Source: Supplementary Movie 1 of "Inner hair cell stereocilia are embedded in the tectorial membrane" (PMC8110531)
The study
The authors use reflected light and fluorescence confocal microscopy to examine how the tectorial membrane (TM) relates to the sensory hair cells and their stereocilia in the organ of Corti, in freshly excised temporal bone preparations from young adult guinea pigs. The cochlea is viewed through an opening at its apex, and sound is delivered by a speaker in the ear canal.

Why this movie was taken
It probes the mechanical relationship between the TM and the reticular lamina (RL), the surface of the organ of Corti facing it. Loud sound (103 dB SPL, near the best frequency, about 200 Hz in this region) is applied for part of the movie and then stopped. No dye is needed: grey level is reflected green laser light, in which the RL is brighter than the nearly transparent TM. Single cross-section view. No labels, clock or scale bar; frame interval not stated. The blue patches in the corners are not explained, possibly a display marker for the darkest pixels.

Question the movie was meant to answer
How do the TM, the RL and the interface between them behave before, during and after loud sound?

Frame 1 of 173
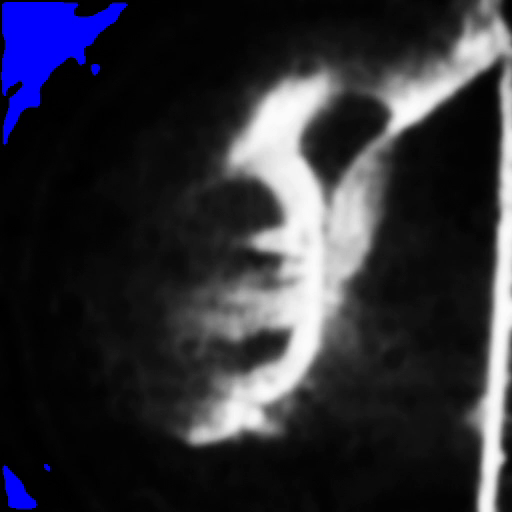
This is the organ of Corti in cross-section, where inner hair cells convert sound into nerve signals and outer hair cells amplify it. The spiral limbus appears to run in at upper right, where Reissner's membrane, the long thin sheet bounding endolymph-filled scala media, meets it. From the limbus the TM, a collagen-rich extracellular gel, extends as a grey wedge over the RL, the bright curved plate of hair-cell and supporting-cell tops. The dark oval beneath the TM's inner part is probably the inner sulcus, the rounded cavity behind the RL the tunnel of Corti, and the streaks beyond it the outer hair cell region.

In other work, sound makes the TM and RL move relative to each other. The resulting shear deflects stereocilia, opening their transduction channels; the tallest outer hair cell stereocilia insert into the TM. The experiment asks whether loud sound near the local best frequency alters this coupling.

For now the TM lies closely against the RL beyond the sulcus, with no obvious wide gap, and the smooth contours suggest a structurally intact organ at rest. The sound is presumably still off, though one frame cannot prove that, and individual stereocilia are not resolved.

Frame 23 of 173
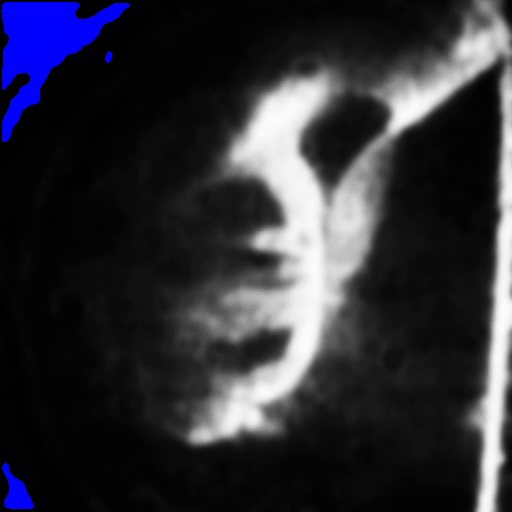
The organ of Corti holds its resting configuration through this interval. The TM stays apposed to the RL beyond the inner sulcus, its limbal attachment and tapering free edge do not move, and the sulcus and tunnel spaces keep their size. The RL stays in place too, so there is no sustained net displacement of one surface against the other.

Only fine texture differs. Streaks in the outer hair cell region are slightly redrawn, and a small dark spot in the RL near the tunnel's outer edge becomes clearer. A tiny drift in the optical plane probably explains this better than a change in the cells, because the large contours stay fixed.

The lack of obvious blur or a positional jump suggests the sound is still off, although vibration too small to resolve would look the same. This steadiness makes a useful baseline: a later change in the TM, RL or their interface would have to exceed these small texture differences.

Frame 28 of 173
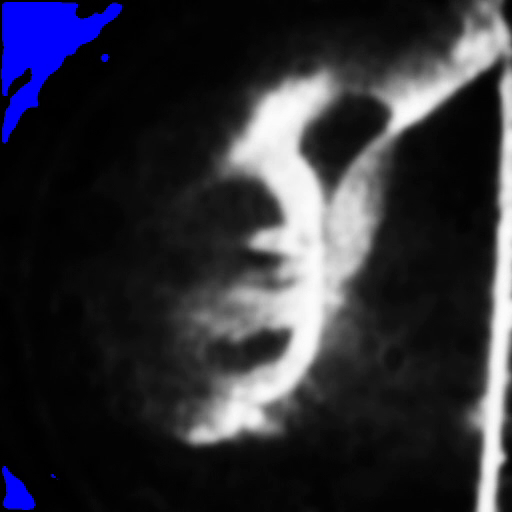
The organ of Corti stays in its resting configuration, with no sustained change in the TM, the RL or their interface. The TM still lies against the RL beyond the inner sulcus, its limbal attachment and free edge hold position, and the sulcus and tunnel spaces keep their shape. The TM gel and the hair-cell and supporting-cell scaffold therefore show no slow creep, swelling or separation.

The streaks in the outer hair cell region and the small dark spot in the RL vary in clarity from frame to frame without a consistent direction. This favours small back-and-forth shifts of the optical section or imaging noise over the steady drift suggested earlier, and gives no evidence of outer hair cells changing shape.

Nothing here marks sound onset, so the interval probably still belongs to the quiet baseline. Stereocilia remain unresolved, so nanometre-scale motion at their tips cannot be excluded.

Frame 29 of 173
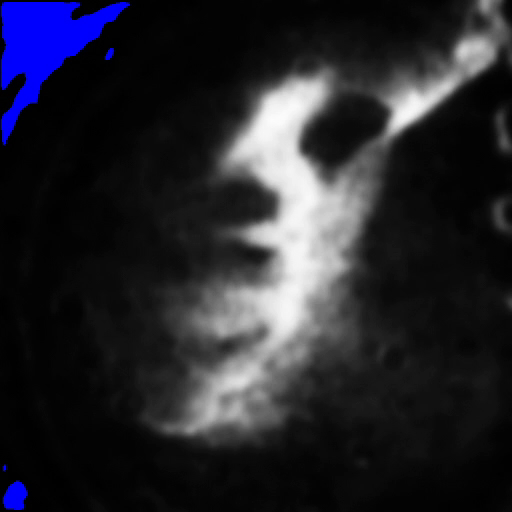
The organ of Corti abruptly leaves its resting configuration between these two frames, probably because the loud sound has just started. The RL shifts away from Reissner's membrane, toward the basilar-membrane side, most strongly in its outer part, while the limbus and inner sulcus barely move. The organ therefore seems to pivot about its limbal side instead of the whole preparation sliding. Reissner's membrane moves the opposite way, leaving only roughly evenly spaced fragments in view, as expected if it oscillates during the scan.

The TM follows the RL and no gap opens between them. Instead the cleft at the sulcus's outer end fills in and the TM–RL boundary becomes diffuse. The TM may be pressing closer, but motion smear or a changed optical section could also merge the two. The narrowed tunnel and outer spaces share that ambiguity.

Shape distortion of this kind mixes vibration with any sustained offset, and stereocilia deflection cannot be read directly.

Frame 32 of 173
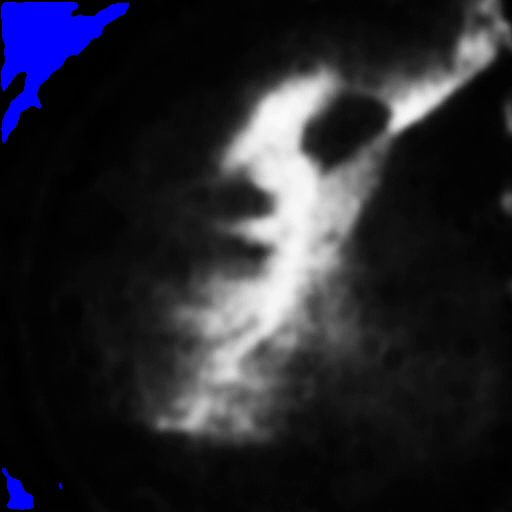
The organ of Corti is being drawn further toward the basilar membrane, so the disturbance is more than vibration about a fixed position. The outer RL's offset from rest nearly doubles across these frames, each step in the same direction, while the limbus stays fixed. The dark fluid space beneath the outer RL has closed, as expected if the organ is contracting or being compressed.

Vibration continues on top of this. Reissner's membrane still shows only as fragments that change position between frames, and the RL is redrawn each time, finally kinked near its outer edge, probably by scan distortion of a moving plate rather than tearing.

Just beyond the tunnel, the TM's endolymph-facing edge retreats by about the same distance as the RL, and no gap opens along the inner part of their boundary. The TM therefore seems to be pulled along, as attachments or close apposition would require, although motion blur could hide a narrow gap. Farther out, a faint haze stays where the outer TM lay while the RL leaves it, with dark pockets between. Contact with the outer hair cells cannot be judged there.

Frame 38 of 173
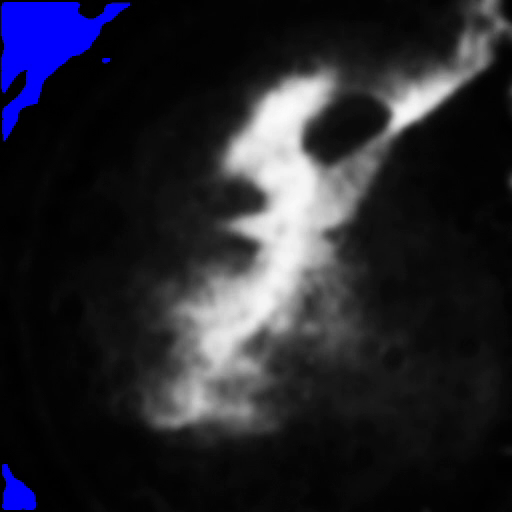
The organ of Corti keeps sinking toward the basilar membrane while it vibrates. The outer RL moves farther from its resting line, and the tunnel narrows to roughly two thirds of its resting area, partly because of motion smear. The retreat is cumulative, unlike the RL's kinks and smears, which appear and vanish between frames and so reflect scanning of a moving plate rather than torn tissue. Fewer fragments of Reissner's membrane reach the field, so it is probably also being displaced, in the opposite direction, as the endolymph space between them widens.

The inner TM follows the RL with no visible gap over the inner hair cell region, consistent with a gel held against, or attached to, a surface that is pulling it along. The small dark spot within it, level with the tunnel's outer side, opens into a notch on its endolymph-facing surface and stays, perhaps because the gel bends or stretches there. Beyond the notch, the faint haze stays in place as the RL leaves it. This could be outer TM left behind or gel outside the optical section, so contact with the outer hair cells is unresolved.

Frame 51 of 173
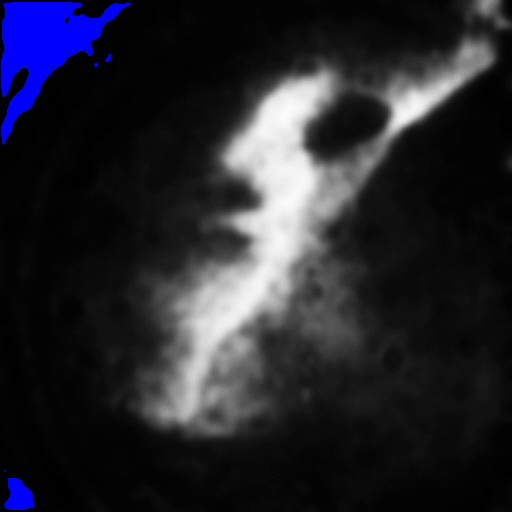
The organ of Corti is contracting progressively toward the basilar membrane under the continuing sound. The outer RL still kinks and recovers from frame to frame, but its average position keeps shifting the same way and the tunnel shrinks to about half its resting area, though smear exaggerates this. The limbus stays fixed, so the organ itself is changing shape. In similar guinea pig preparations, sustained sound at 104 dB SPL caused reversible contraction of the organ with bulging of Reissner's membrane (PMC13375952). Whether hair cells or supporting cells shorten actively, or fluid pressure compresses them, is not shown.

The TM is drawn along. Beyond the tunnel, its edge and the RL have retreated by broadly similar distances, and no gap appears over the inner hair cell region. The inner wedge tapers beside the notch until the notch merges with the endolymph space, as expected of a limbus-anchored gel being pulled and thinned, although vibration also blurs it.

The outer haze remains near the TM's original position, with dark space between it and the RL, so attachment over the outer hair cells is unproven.

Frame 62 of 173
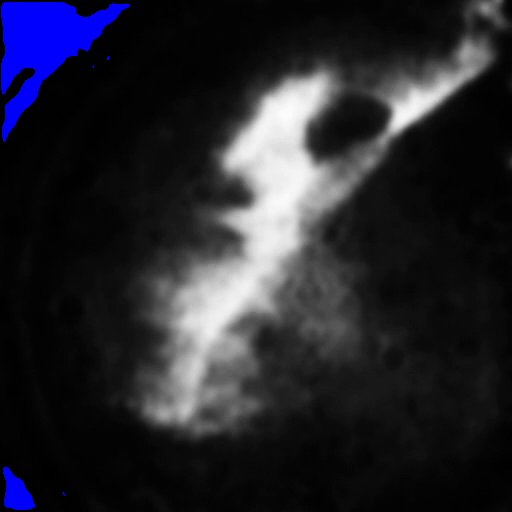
The organ of Corti contracts a little further, with the outermost RL now slowing while the part nearer the tunnel is still retreating. At its outer part the RL lies about three times its own thickness from its resting line, and the tunnel has shrunk to about a third of its resting area, partly through smear. The RL's kinks and the short, regularly spaced bands beside it come and go, as expected of vibrating tissue scanned at successive sound phases, but its average position does not return.

The TM wedge follows. Its endolymph-facing edge runs almost straight from the limbus to the RL, just beyond the inner sulcus, and beyond the tunnel it has been displaced about as far as the RL. The two surfaces therefore behave nearly as one here, with the gel probably stretched between its limbal anchor and the sinking organ. No gap shows over the inner hair cell region, although blur could conceal a narrow one.

The outer haze stays near its original place and a dark gap separates it from the wedge, so contact with outer hair cell stereocilia is unresolved.

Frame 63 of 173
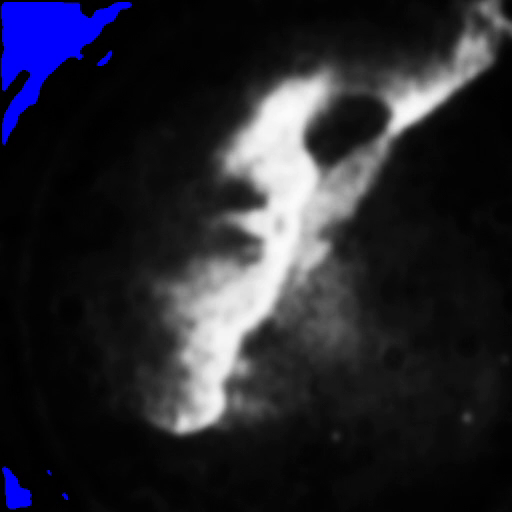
The organ of Corti abruptly regains a sharp outline, probably because the loud sound has just stopped, but it remains strongly contracted. The RL is again a smooth, continuous plate, so its apparent breaks were scan distortion. Its outer part has sprung back only about a fifth of the way to its resting line, the tunnel is still little more than half its resting area and the outer fluid space remains closed. Most of the displacement during sound was therefore a real, sustained offset rather than vibration blur.

The TM has sprung back by about the same amount as the RL beyond the tunnel, and both remain about equally far from rest. With blur gone, the inner wedge still lies against the RL over the inner hair cell region, with even less seam than at rest; only its outer end shows a faint line. The TM was thus carried with the RL during sound, as close apposition or attachment would allow.

A notch and a small outer fragment remain, and part of the earlier tapering was motion-related. The outer TM is only a haze, so stereocilia contact there is unresolved.

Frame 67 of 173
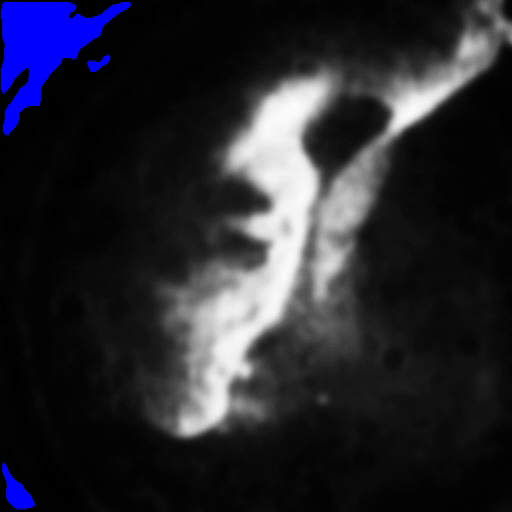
The TM is now separating from the RL after the sound, because the gel springs back faster than the organ. The organ has remained sharp, so the sound has almost certainly stopped. Just beyond the tunnel, the TM's edge covers nearly two thirds of its remaining distance to rest, while the RL covers about a quarter. A dim cleft opens within a frame and deepens into a continuous channel from the inner sulcus, across the inner hair cell region and past the tunnel.

The fragment rejoins the wedge, the notch partly closes and the tip extends outward, so much of the earlier thinning was reversible or motion-related. Elastic recoil of a limbus-anchored gel that had been stretched by the contracted organ is a plausible cause. It also suggests that any attachments can stretch or release while the RL lags.

Separation here could alter the resting deflection of stereocilia, especially in inner hair cells. Because the TM is nearly transparent, the channel may contain fluid or weakly reflecting gel, and strands or stereocilia could still bridge it. A changed optical section could contribute, and stereocilia contact remains unresolved.

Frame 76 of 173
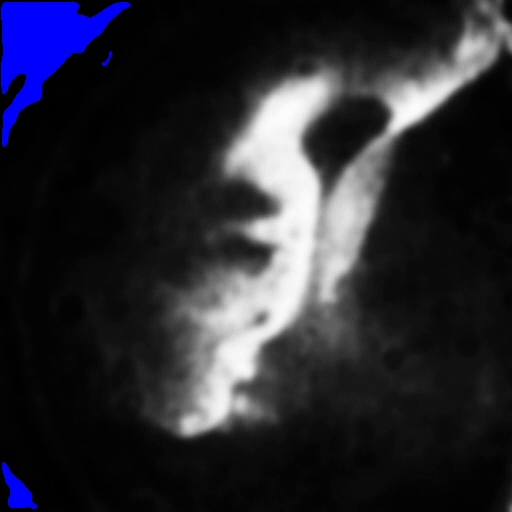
The RL is now catching up with the TM, so the cleft between them is closing. The TM edge is already close to its resting position and slows, while the RL, pivoting about the nearly fixed limbus and inner sulcus, continues back toward the endolymph. The cleft loses more than half its depth over the inner hair cell region and about half farther out. The separation was therefore brief and arose mainly from different recovery speeds, not from lasting loss of the TM's position. Slow relaxation of the contraction, passive or cellular, is probably driving the RL.

The tunnel widens again, and a small dark spot grows rounder in the outer hair cell region, where the outer fluid space lay at rest. This probably marks the space beginning to reopen as the organ re-expands, although a shift of optical section could contribute.

The TM wedge becomes more uniform as its internal dark line fades and its notch softens, which fits relaxation of the gel. The outer TM stays a faint haze, so whether it contacts the outer hair cell stereocilia remains unresolved.

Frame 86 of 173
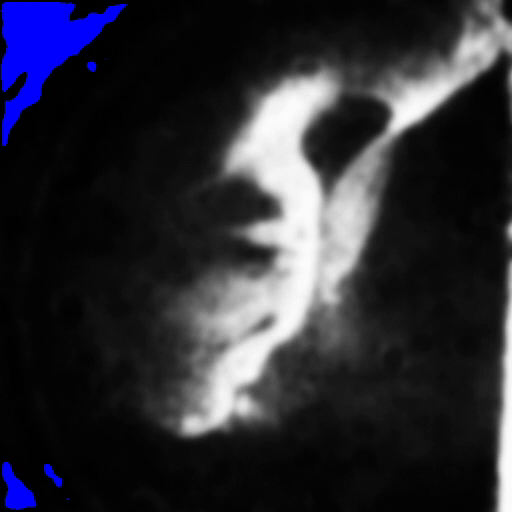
Reissner's membrane is now returning toward the organ of Corti. It re-enters view at the edge of scala media farthest from the limbus and extends step by step toward the limbal side, while the limbus stays fixed, so the whole preparation is not sliding. Its absence during the earlier quiet frames means its displacement at sound onset included a sustained offset, not just vibration.

The outer RL also keeps creeping toward the endolymph, so both boundaries of scala media converge after moving apart at onset. The endolymph space probably expanded during loud sound and is now slowly shrinking as fluid and pressure redistribute; sound-induced endolymph swelling has been proposed in other work. Separate elastic recoil of each membrane would look similar.

The TM wedge moves only slightly as the RL approaches, and the cleft narrows to a dim line. This favours partial re-apposition, although stereocilia contact remains unresolved. The dark spot in the outer hair cell region lengthens into a slit, suggesting local reshaping of a fluid space or a shift of optical section.

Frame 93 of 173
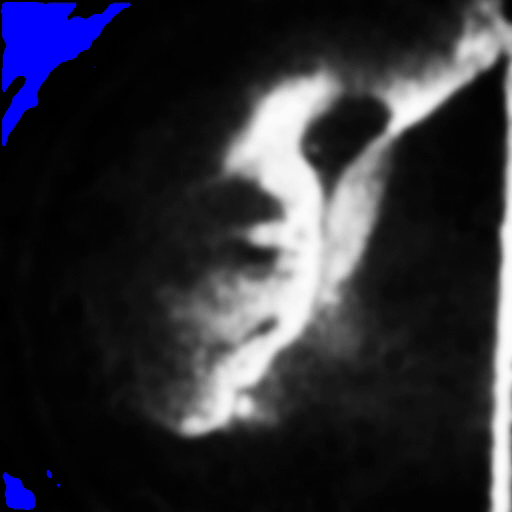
The organ of Corti and Reissner's membrane keep closing in on each other as recovery continues. Reissner's membrane, now a nearly unbroken sheet along scala media, moves toward the organ, and the outer RL advances toward it by almost as much. The limbus and inner sulcus stay put, so this is not sliding of the preparation. The matched approach fits gradual shrinkage of an expanded endolymph space as the organ re-expands, although separate elastic recoil would look the same. The steady, one-way movement, without the fragmentation seen during sound, points to slow relaxation rather than vibration.

The TM wedge hardly moves because it is already close to its resting place. Beneath it, the dim cleft has narrowed to a seam nearly as faint as the one before sound, both over the inner hair cell region and just beyond it. Visible apposition is therefore largely restored, although this does not show that stereocilia attachments are.

The outer TM remains a faint haze. The slit in the outer hair cell region enlarges, consistent with the outer fluid space reopening and giving no sign of progressive damage there.

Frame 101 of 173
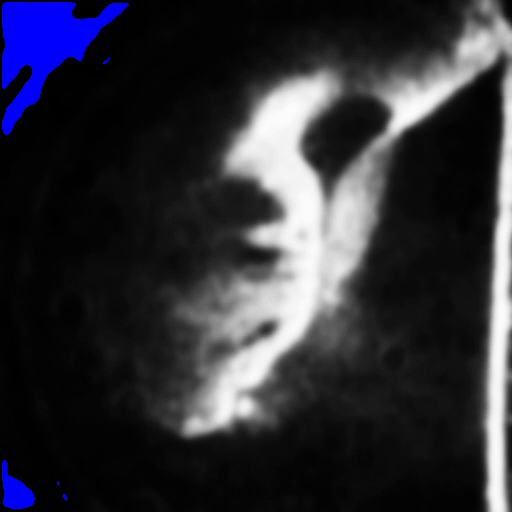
Reissner's membrane and the outer RL are still relaxing toward each other at similar speeds. The membrane advances by small steps in one direction. The outer RL moves by about the same amount in the opposite direction, while the RL nearer the inner hair cells has almost stopped. The organ's inner part has therefore nearly finished recovering, and its more compliant outer part has not. The limbus stays fixed, which excludes simple sliding within the image.

Continued shrinkage of the endolymph space fits because both of its boundaries still close on it. Relaxation of the organ and recoil of the membrane at similar rates would look alike. The slit in the outer hair cell region also widens slightly, as expected if the organ is still re-expanding.

The TM wedge holds close to its resting place. The seam beneath it is now about as faint as before the sound, so the visible TM–RL interface has recovered ahead of the outer organ and Reissner's membrane. The outer TM is still only a haze, leaving its contact with outer hair cell stereocilia unresolved.

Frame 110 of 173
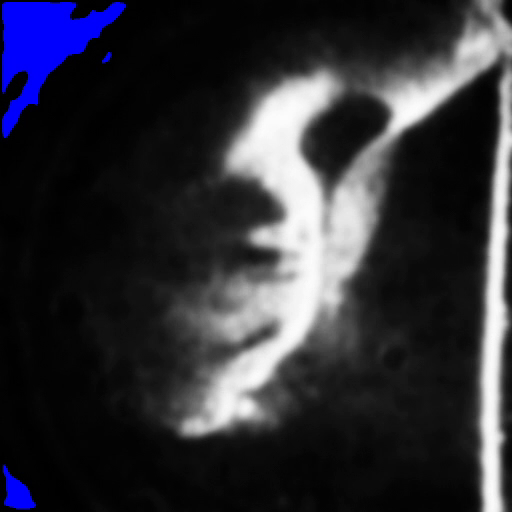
Reissner's membrane creeps past its resting position, so that its visible span now lies slightly nearer the organ than before the sound. It is not relaxing alone: the outer RL advances by a similar distance from the other side, though it is still short of its own resting line. The two differences roughly cancel, and the mean distance between the organ and the membrane is about what it was at rest. This fits endolymph volume having nearly recovered while both boundaries remain slightly displaced toward the basilar-membrane side. One section cannot establish volume, however, and elastic recovery remains possible.

The TM wedge keeps its limbal anchorage and has come within a small distance of its resting outline. The seam beneath it is as faint as before the sound just beyond the tunnel, though slightly darker next to the inner sulcus. The interface thus looks recovered, not stuck in an altered state.

The slit in the outer hair cell region widens clearly, showing the outer fluid space still reopening as the organ re-expands. The outer TM remains a haze, and stereocilia contact is still unresolved.

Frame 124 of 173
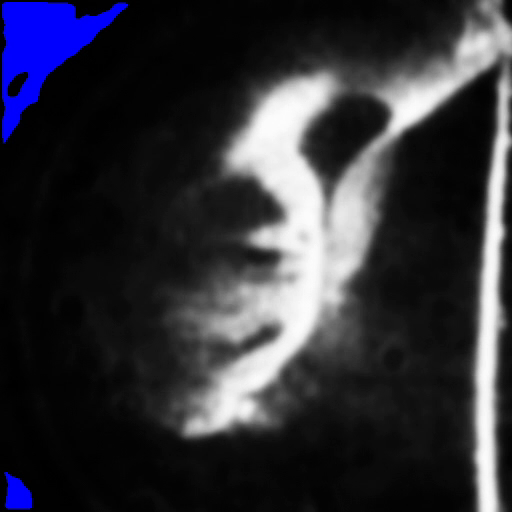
Reissner's membrane and the outer RL continue to approach each other by similar small amounts, while the TM–RL interface stays close to its resting appearance. Reissner's membrane already lay nearer the organ than before the sound, and the distance between them now falls slightly below its resting value. Endolymph loss beyond simple recovery, or a changed pressure balance across the membrane, could explain this. Elastic recovery of the membrane alone would not obviously carry it past its resting position.

The outer RL is still flattening back toward its resting curve, and the slit beneath it in the outer hair cell region keeps widening, so the organ's outer part is still re-expanding. Nearer the tunnel, the RL is almost back in place.

The TM wedge keeps its limbal anchorage. The seam is as faint as at rest just beyond the inner hair cell region, though a little darker close to the inner sulcus, which may reflect a small remaining separation or the exact optical section. The outer TM is still a faint haze over the outer hair cells, so stereocilia contact there cannot be judged.

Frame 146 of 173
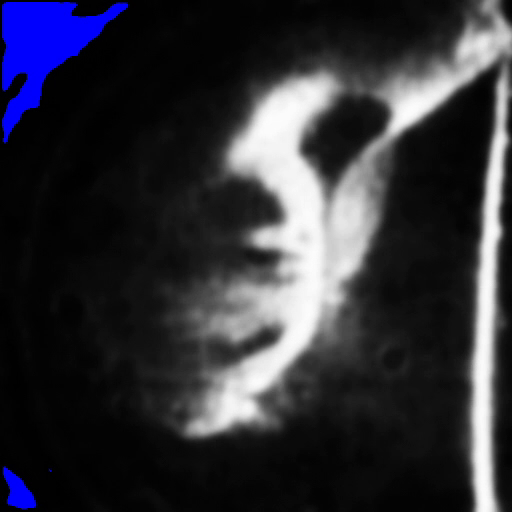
The outer RL is now the faster of the two relaxing boundaries. It keeps advancing toward its resting curve, while Reissner's membrane moves about half as far toward it and is slowing. The space between them continues to narrow below its resting width, more from the organ's side than the membrane's. The organ's late re-expansion may be displacing endolymph out of this section, although fluid absorption or a slight shift of the optical section would look similar.

The slit in the outer hair cell region widens further, so the outer fluid space is still refilling or being drawn open as the RL rises. The limbus stays fixed, which makes sliding of the preparation in the image plane unlikely.

The TM wedge keeps its limbal anchorage and lies close to its resting outline. The seam beneath it again resembles the one before sound, including close to the inner sulcus where it had been slightly darker. The visible interface has therefore returned close to its pre-sound state. The outer TM is still a haze, and the state of the stereocilia remains unresolved.

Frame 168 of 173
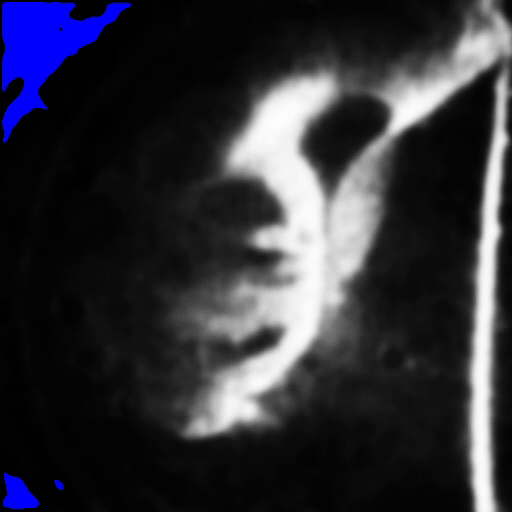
The organ of Corti is close to a standstill, with only its outer part and Reissner's membrane still creeping. Each moves a very small distance toward the other, so the last phase of relaxation is shared by both boundaries. The steps are smaller than before but still in one direction, which distinguishes them from flicker.

The TM wedge keeps its limbal anchorage and its outline is close to that before the sound. The seam beneath it, beside the inner hair cell region and beyond, stays about as faint as at rest. Whatever briefly opened at this interface has therefore closed again on the timescale of the movie, as far as reflected light can show.

The slit in the outer hair cell region widens a little more, and a faint strand beside it and the gaps between streaks become slightly clearer, as expected of continued re-expansion. The outermost RL still lies a little short of its resting curve. A slight drift of the optical section could contribute to these fine differences. Stereocilia contact beneath the hazy outer TM remains unresolved.

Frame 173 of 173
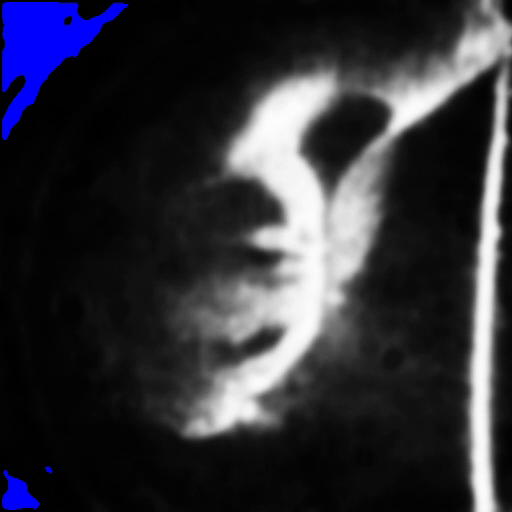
The organ of Corti has come to rest, with almost no change beyond flicker. Reissner's membrane no longer advances measurably, and the TM wedge, still anchored at the limbus, lies close to its pre-sound outline with a seam about as faint as at rest.

Across the movie, the parts recovered at different rates. Vibration ended almost at once when the sound apparently stopped, but most of the organ's contraction outlasted it. The TM sprang back first, opening a brief cleft, and the inner RL followed and closed it. The outer RL relaxed slowest: its outermost part is still slightly short of rest, and the fluid space beneath it has regained only about 60% of its resting area in this section. Reissner's membrane went the other way, ending nearer the organ than it began.

The visible TM–RL interface therefore recovered, while small differences persist elsewhere, to which drift of the optical section could contribute. Because the TM is nearly transparent, a faint seam cannot show whether the stereocilia are attached. Labelling the TM and hair bundles would be needed to tell.

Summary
The organ of Corti senses sound when motion between the RL and the limbus-anchored TM deflects hair-cell stereocilia. At rest (frames 1–28) the TM lay against the RL, with a thin, dim seam. At frame 29 sound apparently began. Until frame 62 the organ vibrated and also contracted progressively toward the basilar membrane: the outer RL retreated about three times its own thickness, the tunnel shrank, and Reissner's membrane moved the opposite way. Beyond the tunnel, the TM was carried as far as the RL. At frame 63 sharp outlines returned, but most of the contraction remained and the TM still lay against the RL. By frames 66–67 the TM had recoiled faster than the RL, opening a cleft. The RL then caught up, and by about frames 93–101 the seam was nearly as faint as at rest. The outer RL and Reissner's membrane kept converging until near the end. No time scale is given.

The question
Largely answered for the visible surfaces. Before sound, the TM and RL lie close together (frames 1–28). During sound, the organ contracts and pulls the TM with it, without a visible gap over the inner hair cell region (frames 29–62), although blur could hide a narrow one; sharp frame 63 supports contact. A cleft opens only briefly afterwards (frames 64–76), because the TM recovers faster, then closes. This behaviour suggests firm but extensible attachment rather than a loosely resting TM. By contrast, in the study's calcium-removal movie, loud sound leaves the TM folded back at the limbus. Sound timing is inferred. Contact with individual stereocilia, and with outer hair cells beneath the hazy outer TM, is not shown.

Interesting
1. Reissner's membrane overshoots: it passes its resting position around frame 100 and ends nearer the organ, leaving the space between them about 10% narrower in this section. Endolymph may have fallen below baseline, or the pressure balance may have changed. The limbus stays fixed, so in-plane drift is unlikely; the shift is clear, its cause uncertain. Test with silent controls and volumetric imaging.

2. The fluid spaces inside the organ close and reopen. The outer space closes by frame 32, returns as a small spot by frames 67–76 and a slit by frame 86, and reaches only about 60% of its resting area by frame 173. In similar preparations, 104 dB SPL sound caused reversible contraction with bulging of Reissner's membrane (PMC13375952). Moderate confidence, because the optical section may shift. Test with three-dimensional imaging of dye-filled spaces.

3. Between frames 63 and 67 the TM covers nearly two thirds of its remaining way back, the RL about a quarter. This mismatch could temporarily alter resting hair-bundle deflection and sensitivity. High confidence for the rates, low for the consequence. Test by labelling the TM and stereocilia while recording hair-cell potentials.

